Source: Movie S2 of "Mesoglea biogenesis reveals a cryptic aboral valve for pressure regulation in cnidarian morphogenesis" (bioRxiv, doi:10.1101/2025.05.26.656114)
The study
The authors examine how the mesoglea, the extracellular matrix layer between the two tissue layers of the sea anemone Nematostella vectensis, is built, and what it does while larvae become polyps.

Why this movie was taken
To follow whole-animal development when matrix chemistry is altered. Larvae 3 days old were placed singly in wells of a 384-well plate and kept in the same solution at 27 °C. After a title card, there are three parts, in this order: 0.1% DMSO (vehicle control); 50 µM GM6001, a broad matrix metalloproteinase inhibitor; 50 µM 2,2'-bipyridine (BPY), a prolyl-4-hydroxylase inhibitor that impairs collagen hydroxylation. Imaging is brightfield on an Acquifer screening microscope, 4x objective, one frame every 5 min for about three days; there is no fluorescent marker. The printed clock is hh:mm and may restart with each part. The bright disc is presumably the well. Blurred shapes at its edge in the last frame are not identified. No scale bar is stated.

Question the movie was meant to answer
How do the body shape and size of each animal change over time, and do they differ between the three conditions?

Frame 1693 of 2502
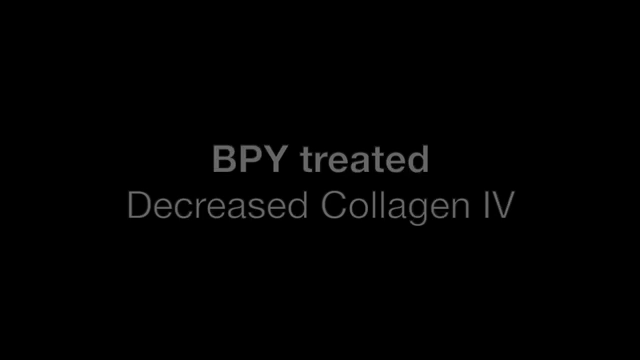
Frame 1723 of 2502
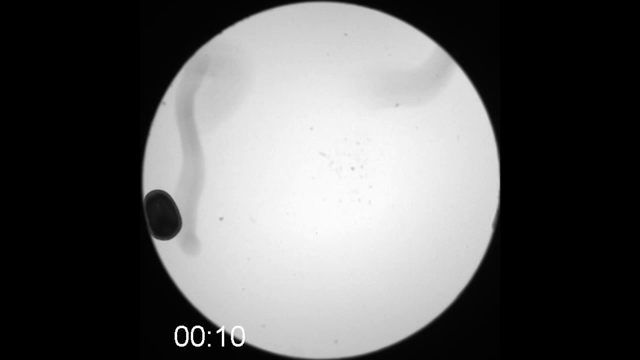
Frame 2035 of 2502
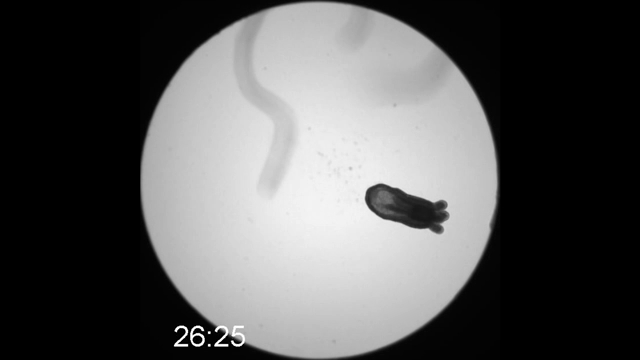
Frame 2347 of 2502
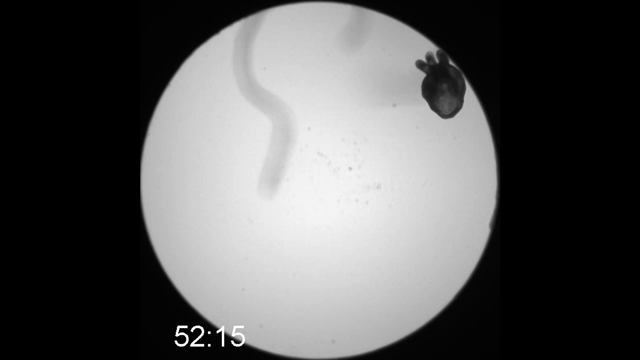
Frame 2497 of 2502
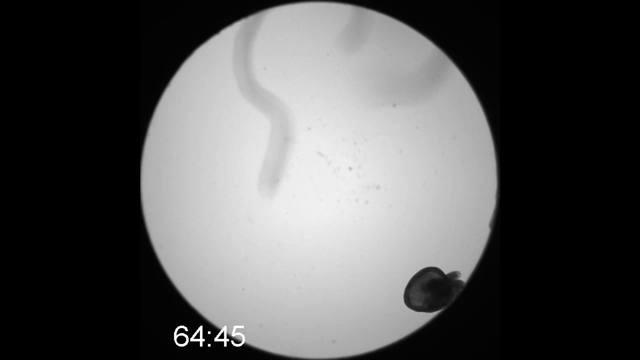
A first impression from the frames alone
A second, separate shape failure: the BPY column shortens and widens into a sac at constant volume. Seen: about 13 h after the volume step, the column goes from a cylinder to a body almost as wide as long (41:00, 46:50, 53:05, 64:45), with little further change in estimated volume. Similar short, wide shapes at 31:00 reversed within 25 min, but these do not last long out of the round state. Inference: the delay suggests slow loss of resistance to circumferential stretch as old collagen is spread or turned over without replacement. Sustained longitudinal contraction is the main rival.

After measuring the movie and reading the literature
Collagen-starved sea anemone polyps slowly become sacs
In both of two filmed sea anemone polyps given a drug that impairs collagen assembly, the body column slowly shortens and widens into a sac; the source paper already reports this, and the films add only a hint that the rounding does not keep step with the sudden fluid losses.

The test that would decide the cause, relaxing live rounded polyps, was not done and cannot be done on these movies. What follows rests on two BPY animals, one per movie.

A Nematostella larva kept in bipyridine first elongates and then turns into a sac. In Movie S2 the animal lost 24% of its estimated volume at about 25 h while staying slender (aspect ratio 3.2 to 2.7). It then became 36% shorter and 40% wider until about 45 h, and none of 49 later samples exceeded an aspect ratio of 1.5. Four volume estimators change by +1 to +25% during this rounding, so there is no loss, but constancy is approximate.

The first reader's timing is wrong. Rounding starts at 27.5-29.5 h by ramp fits, not at 38:30. The 13 h delay, used to argue for slow spreading of old collagen, is really 2-4 h and perhaps less. A second rise in debris at about 28.7 h means that another leak near the onset is possible.

The Movie S3 BPY animal also rounds, from 3.2 to about 1.4 between 30 and 45 h, but its volume falls by about 18% on the way. Most of the change precedes the first specks seen, at 43.8 h, and the large plumes from 48 h. The clip begins at 30 h, so an earlier leak is not excluded. Later this animal lengthens slightly, to 1.6-1.8, which speaks against a fully irreversible yield.

Volume loss alone did not round the one leaking control polyp, nor the GM6001 animal, which lost about a quarter of its volume between 41 and 47 h without widening. The DMSO animal stayed slender in a rough measurement.

The source paper reports the phenomenon: progressive reversal of elongation in 20 animals, a rounded inset, lateral tissue expansion, and a mesoglea too weak for hydraulic stress. Its Fig. 3B already shows leaks starting at very different aspect ratios. The published version, PMC13089338, says the same. Fig. S4A, body length over time, could not be opened. What is left is a detail: in one animal, widening runs on without further volume loss after the step.

The cause is open. A yielding, collagen-poor wall is the best account and the authors' own; collagen IV is about halved. But hoop yielding is inferred, and the BPY mesoglea is thicker on average. Sustained contraction and drug toxicity remain possible. Plotting leak time against rounding time for the existing 20 animals would settle whether the two are separable.

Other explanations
(1) Sustained longitudinal contraction or weak circular muscle, about 25%. For: brief contractions give the same outline (S2 30.75 h; S3 31.8 h). Against: change over about 15 h, 0 of 49 late samples re-elongated. MgCl2 before fixation does not decide it: shape before and after was not reported. (2) Drug toxicity or metal chelation, about 12%. For: no rescue. Against: animals still move and extend tentacles. (3) Rounding driven by leakage, about 7%. Against: S2 loses 24% without widening; the control polyp and the GM6001 animal (77k to 57k px3 between 41 and 47 h) lose volume without widening. For: in S2 debris rises again at about 28.7 h (308 to 431 per 1e5 px), close to rounding onset, so a second leak is possible; in S3 volume falls during rounding, and AR drops from about 1.7 to 1.4 around the first specks at 43.8 h. (4) Tilt, mask or wall-contact artefact, about 1%.

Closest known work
PMC13089338 (passages opened), the published version of the same study, is nearest: same animals, drug, rounding and weak-mesoglea explanation. Left as new: only the individual-animal timing, that most of the widening in one S2 animal follows the volume step without further loss. PMC11829772 (passages opened): a molecular corset with collagen IV limits widening of Drosophila egg chambers; same principle, but failure to elongate, not reversal. PMC6659696 (passages opened): basement membrane stiffness and follicle elongation; Perlecan-depleted soft follicles fail to elongate. PMC12549020 (passages opened): Nematostella matrisome; no collagen-inhibition rounding in passages read. Stokkermans et al. 2022 was not found by search and not opened.

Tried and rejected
The reader's 13 h delay: rejected. My own first wording, that the leak order is reversed in S3: narrowed, because the clip starts at 30 h, faint specks appear already at 43.8 h rather than 48 h, and volume declines before that. Body outlines in a check locked onto the dark background (constant AR 1.70) and are discarded; only its debris counts after 32 h and frames are used; S3 shape comes from a check. S2 debris climbs slowly from 17.8 h (175) to 23.7 h (216), then 312 at 25.3 h and 431 at 28.7 h: in line with leakage but not a clean step, since the moving animal changes the masked area. First DMSO segmentation discarded, second rough. Exponential fit is worse than sigmoid or linear ramp. Three searches for cnidarian rounding after collagen inhibition gave nothing relevant; weak evidence.

